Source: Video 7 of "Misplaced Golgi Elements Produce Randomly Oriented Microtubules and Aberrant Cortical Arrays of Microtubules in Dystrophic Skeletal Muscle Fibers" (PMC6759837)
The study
The authors compare microtubules and Golgi elements (small Golgi stacks that serve as microtubule-organizing centers) in muscle fibers of wild-type mice and of mdx mice, which lack dystrophin and model Duchenne muscular dystrophy. They film fluorescent microtubule markers in live fibers.

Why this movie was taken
It is the mdx member of a wild-type/mdx pair with the same marker. A single fiber, isolated from the flexor digitorum brevis muscle after DNA electroporation, expresses EB3-GFP (green). EB3 binds the plus ends of growing microtubules and detaches from shrinking ones, so only growing ends are marked. Regular background striations are inherent to EB3-GFP expression in these fibers. Single panel, confocal, 37°C; the fiber's long axis runs along the long side of the image. About 0.65 s per frame; the printed clock runs from 8.45 s to 1 min 7.6 s. Scale bar 7.5 µm.

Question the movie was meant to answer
Where, in which directions and how do microtubule plus ends grow in a fiber without dystrophin, and where do they start?

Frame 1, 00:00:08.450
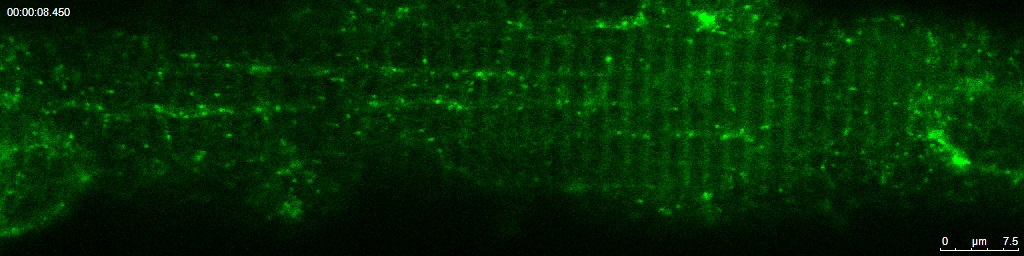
This is one multinucleated muscle fiber whose microtubules form a lattice just under the membrane, threaded between and over the myofibrils. Muscle fibers have no working centrosome. From other work, their microtubules are nucleated at small Golgi elements, clustered around nuclei and scattered through the fiber, and grow by adding tubulin at plus ends until they switch to shrinkage. Dystrophin binds microtubules and helps guide them into an orderly grid; in mdx fibers that grid is disordered. The movie asks whether growth and its starting points persist without dystrophin, and along which paths.

The fiber already holds many growing ends: EB3-GFP marks scattered puncta, many strung in rows along the long axis, which suggests that several microtubules share longitudinal tracks, perhaps as bundles. Other puncta lie between the rows without obvious order. The brightest EB3 patches, one at the fiber's edge and an elongated one beside a dim area that is probably a nucleus, could be dense nucleation sites or simply accumulated EB3. A curved rim at the opposite end may outline another nucleus. The regular cross-bands reflect EB3-GFP on the sarcomeric repeat, not microtubule growth. One frame cannot give direction or origin; those need moving comets.

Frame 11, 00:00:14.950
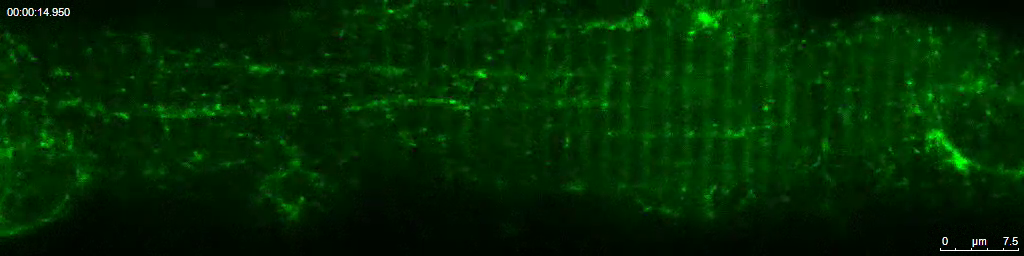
Microtubules are growing in both directions along the fiber while the paths they use stay put. The long rows of EB3 persist, but the puncta within them advance at roughly 0.14 µm/s, close to a micron over this interval. On the short row over the striations, two ends move away from the nucleus with the elongated patch. Near the rim at the opposite end, ends on the lower long row run toward that patch. Other ends cross the fiber or run obliquely between the rows. Directed growth therefore continues without dystrophin, and the rows carry successive plus ends rather than fixed EB3.

The two brightest patches stay anchored, so neither is a travelling comet. Short EB3-marked projections at the inner tip of the elongated patch change shape, briefly reaching outward and then breaking into separate puncta. That suits local growth from a nucleation site, though ends passing through would look similar. Near the fiber's lower edge, scattered puncta trace a small ring, perhaps microtubules around a nucleus. The loss of faint puncta is partly video compression, not evidence of shrinkage.

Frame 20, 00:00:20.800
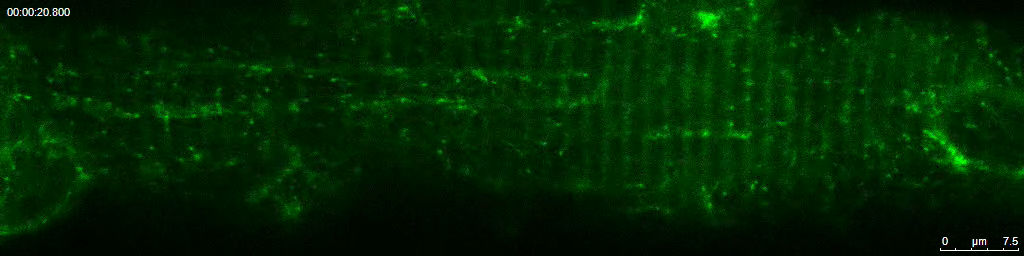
Growing ends keep replacing one another on the same longitudinal tracks, so the tracks outlast the ends that EB3-GFP marks. The upper long row now reads as a thin, nearly continuous line reaching several microns farther along the fiber. That is too fast for one plus end moving at about 0.14 µm/s; several ends are growing on that stretch at once, perhaps helped by a small focus change. Traffic runs both ways: ends on the short row over the striations move away from the nucleus with the elongated patch, while others near the opposite nucleus move toward it.

Two probable starting points appear. Beside the nucleus, the elongated patch keeps its bright shaft while the hooked lobe at its inner tip thins and straightens, and two ends can be followed from the edge of its outer focus, about 2 µm into the fiber for the farther one. Near the opposite nucleus, several ends set off in different directions within a few seconds from one small EB3 focus in line with the upper track. Ends diverging from a fixed spot fit nucleation there, though microtubules anchored or passing through would look the same.

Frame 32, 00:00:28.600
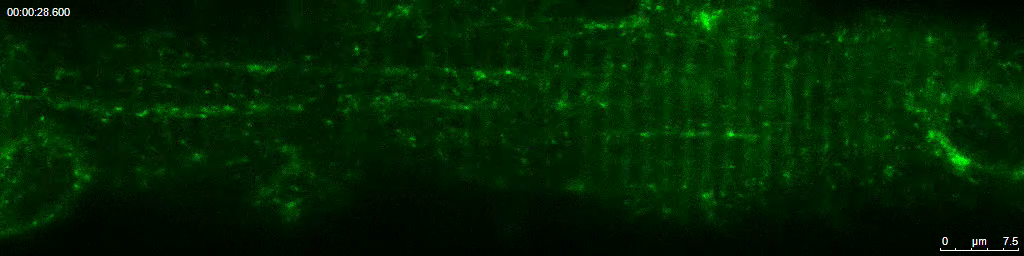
Growth is being redistributed among tracks that themselves stay in place. The upper longitudinal row loses its far stretch toward the striated region, while the lower row fills in to a nearly continuous line. On the short row over the striations, several ends run away from the nucleus with the bright patch, the brightest at about 0.2 µm/s, and others beyond its bright focus run the opposite way. The row is thus a shared path fed by successive ends. A slight focus change could add to the shift between the long rows.

EB3 puncta now trace most of the rim of the probable nucleus at the far end from the elongated patch, which supports microtubules growing around its envelope. The patch itself lies along the border of the other dim, probably nuclear area. Its core holds still while its inner tip becomes blunt. From the shaft, one end emerges and advances about a micron into the fiber, at about 0.2 µm/s. A fixed perinuclear site with ends leaving it fits a Golgi-associated organizing center, although no Golgi marker shows what it is.

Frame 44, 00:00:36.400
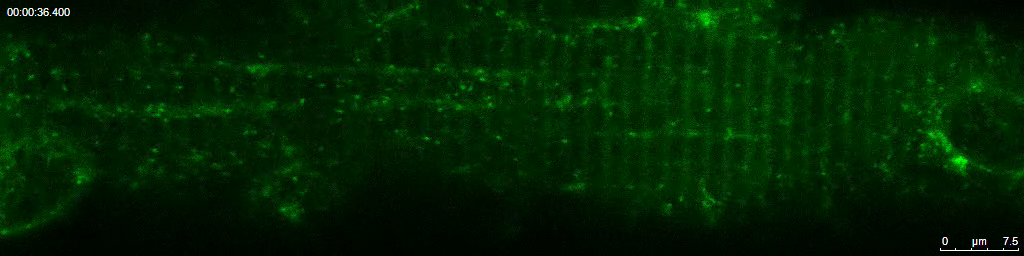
Microtubule ends are spreading into the fiber from the bright EB3 patch beside the nucleus. Three more ends set off within a few seconds, two from the patch's inner end and one from its outer focus, and move away from the nucleus at 0.15-0.18 µm/s, following the one that left earlier. At the same time the shaft dims and narrows, leaving one compact focus at the outer end, and the inner end frays into small puncta, some of which are these departing ends. This makes the patch a good candidate for a nucleation or anchoring site. The dim area beside it now has a sharper, rounder border, which supports a nucleus but also suggests a slight focus shift that could explain part of the dimming.

Along the fiber, the upper longitudinal track keeps only scattered puncta in its far stretch; one end there advances toward the patch. The lower track breaks into separate puncta. The short row over the striations dims somewhat, but an end still runs along it away from the patch. Growth thus continues both ways along the axis.

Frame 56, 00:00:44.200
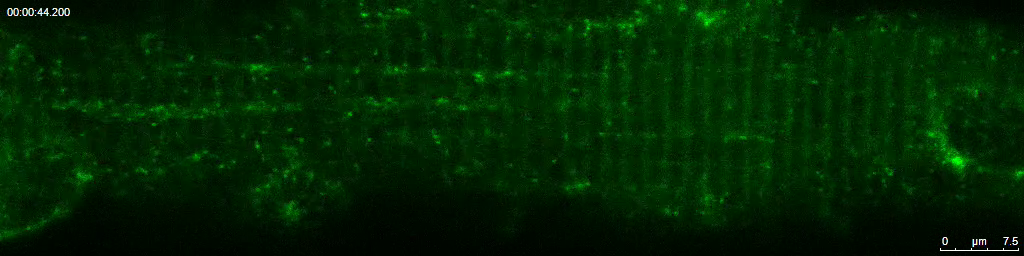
Microtubules on the short row over the striations grow in opposite directions at the same time. One EB3 focus shifts steadily toward the nucleus with the bright patch, covering roughly 1.4 µm in 8 s (about 0.2 µm/s). Another, at the row's far end, runs the other way at about the same speed before dimming. A fainter punctum above the row creeps toward the patch for most of the interval and vanishes, as expected if its end stopped growing or left focus. One short longitudinal path can therefore carry microtubules of opposite polarity.

Spots on the row that stay at sarcomere spacing may be EB3 on the striations rather than growing ends, so only moving foci count as growth.

The two long tracks persist, and ends on the upper one mostly run away from the nucleus with the patch. Beside that nucleus, the compact focus stays anchored as the upper border blurs, partly from focus, while the ends that left the patch continue into the fiber. It remains the likeliest nucleation site here, but a microtubule passing through it cannot be excluded.

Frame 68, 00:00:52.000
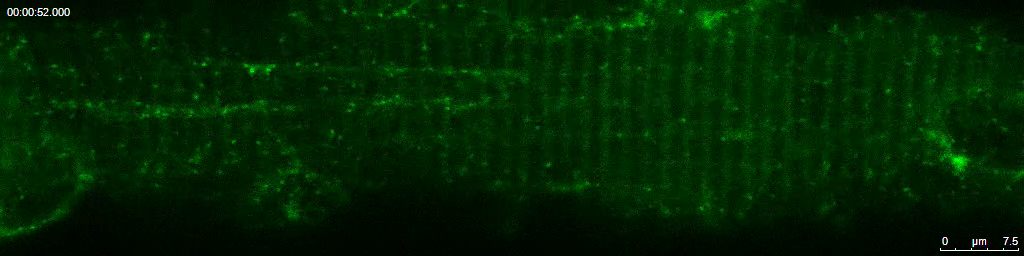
Ends keep leaving bright EB3 foci on the upper long track. From the focus toward the striated region, one end moves away from the nucleus with the bright patch at about 0.17 µm/s. The brighter focus nearer the opposite nucleus broadens and splits, and ends leave it in both directions. Such foci probably mark nucleation sites or places where microtubules overlap. Near the rim-outlined nucleus, another end leaves the small focus in line with this track, heading the opposite way.

Over the striated region, an EB3 punctum below the upper track's line creeps away from the nucleus with the patch, covering about 1.1 µm in 8 s (roughly 0.14 µm/s), while the sarcomeric bands stay put. Growth along the axis is therefore two-way. Nearby puncta that stay on one band are probably paused ends or EB3 on the striations.

Both long tracks persist. The focus travelling on the short row slows and fades, as an end does when it stops growing or leaves focus. The compact perinuclear focus remains anchored as its side arm shrinks, and one more end moves out of the patch into the fiber.

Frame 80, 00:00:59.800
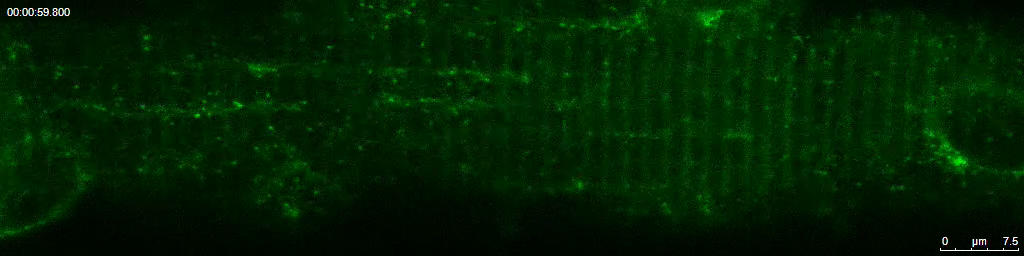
Growing ends continue to occupy the same longitudinal tracks, but they are redistributed along them. Near the rim-outlined nucleus, the lower track narrows from a loose band of EB3 puncta to a thin arc bowing over a small dim area. Probably fewer ends are growing there, leaving the path of one microtubule or a tight bundle visible, perhaps deflected around an organelle. Farther along this track, two ends approach each other from opposite sides, so it carries microtubules of both polarities.

Over the striations, the short row shows as a faint line crossing several sarcomeric bands, and an end advances along it away from the nucleus with the patch at about 0.16 µm/s. A longitudinal microtubule path evidently remains there.

The compact perinuclear focus dims, and puncta appear on its fiber side. At least two of these are ends moving out of the patch into the fiber, one of which sets off in this interval, so the apparent dispersal is partly outward growth. The sharper nuclear outline points to a focus shift as well. The focus itself stays at the envelope.

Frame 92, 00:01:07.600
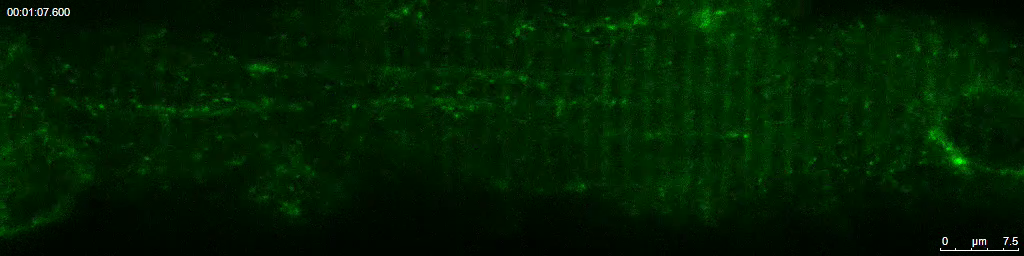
Next to the nucleus, the EB3 patch again reads as a narrow rod about 4 µm long along the envelope. Its inner tip brightens over about 4 s, while the shaft keeps nearly the same brightness and looks narrower because the puncta flanking it fade or travel outward into the fiber. The outer focus never moves. A fixed perinuclear structure that sends out ends throughout the movie fits an organizing center at the nuclear envelope or its associated Golgi, both of which have this activity in cardiac muscle cells (PMC7725499). The nuclear border also changes, so focus may contribute.

The lower long track gains puncta several microns into the striated region, building up over several seconds, as expected if several ends grow there. The upper track dims, partly with the general loss of brightness. The small focus near the opposite nucleus sends out two more ends.

By the end, the movie supports persistent longitudinal paths without dystrophin, two-way growth along them, and some transverse growth. Ends repeatedly leave a few fixed foci, the likely starting points, though no marker identifies these.

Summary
In this mdx fiber, microtubules keep growing without dystrophin along lasting longitudinal paths on which individual growing ends come and go. Muscle fibers lack a working centrosome and, from other work, nucleate microtubules at Golgi elements and nuclei. EB3-GFP marks only growing ends, so a persistent EB3 row means that successive ends share a track, perhaps a bundle. Two long tracks, roughly 3.5 µm apart, last from 8 s to 67 s, while EB3 shifts along and between them. The upper track reaches farther into the striated region at about 21 s and has lost most of that stretch by 29 s. The lower one adds puncta there between 60 and 67 s. Hundreds of ends can be followed, at about 0.14 µm/s (middle half 0.12–0.16), most for roughly 10 s and 1–2 µm. Ends repeatedly leave an anchored EB3 patch beside one nucleus and a small focus near the other. Focus drift and declining brightness, probably bleaching, limit how much loss of EB3 means.

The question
The movie answers most of it. Where: EB3 concentrates on long tracks parallel to the fiber axis and around nuclei, with less ordered puncta between. Direction: about half of the moving ends run within 30° of the axis, in both directions, and about a quarter run within 30° of transverse; the rest are oblique. On the upper long track most ends (22 of 29) grow away from the nucleus with the bright patch, whereas on the half of the lower track nearer the other nucleus more (21 of 31) grow toward it. How: ends re-use existing paths, appearing and vanishing within seconds to tens of seconds. Where they start: partly answered. Ends diverge from a few fixed foci, but no Golgi marker is present, and a microtubule passing through a focus would look similar. In the paired wild-type movie, judged the same way, the balance is reversed: about half of the ends run transversely, along the striations, and a third longitudinally. That fits loss of transverse guidance without dystrophin, but it is one fiber of each genotype.

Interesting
First, a small focus near the rim-outlined nucleus sends out about ten ends in several directions during the minute, more than randomly directed ends would give. It behaves like a Golgi-type organizing center in the cytoplasm. Confidence is moderate to high that ends diverge from it, low about what it is. The bright stationary focus on the upper long track may be similar, since a few ends leave it both ways. Co-imaging a Golgi marker and regrowth after nocodazole washout would test this.

Second, the perinuclear patch sends ends mainly away from the nucleus into the fiber, at 0.14–0.20 µm/s for most, while its outer focus stays fixed. Its apparent losses and gains of EB3 are partly departing ends and partly focus. Confidence is moderate. Fast z-stacks with a nuclear-envelope or pericentrin marker would separate these.

Third, the two long tracks appear to have opposite polarity biases, so each may be fed by different sites. Confidence is low to moderate with about 30 ends on each. Longer recordings and tracking back to origins in both genotypes would test it.

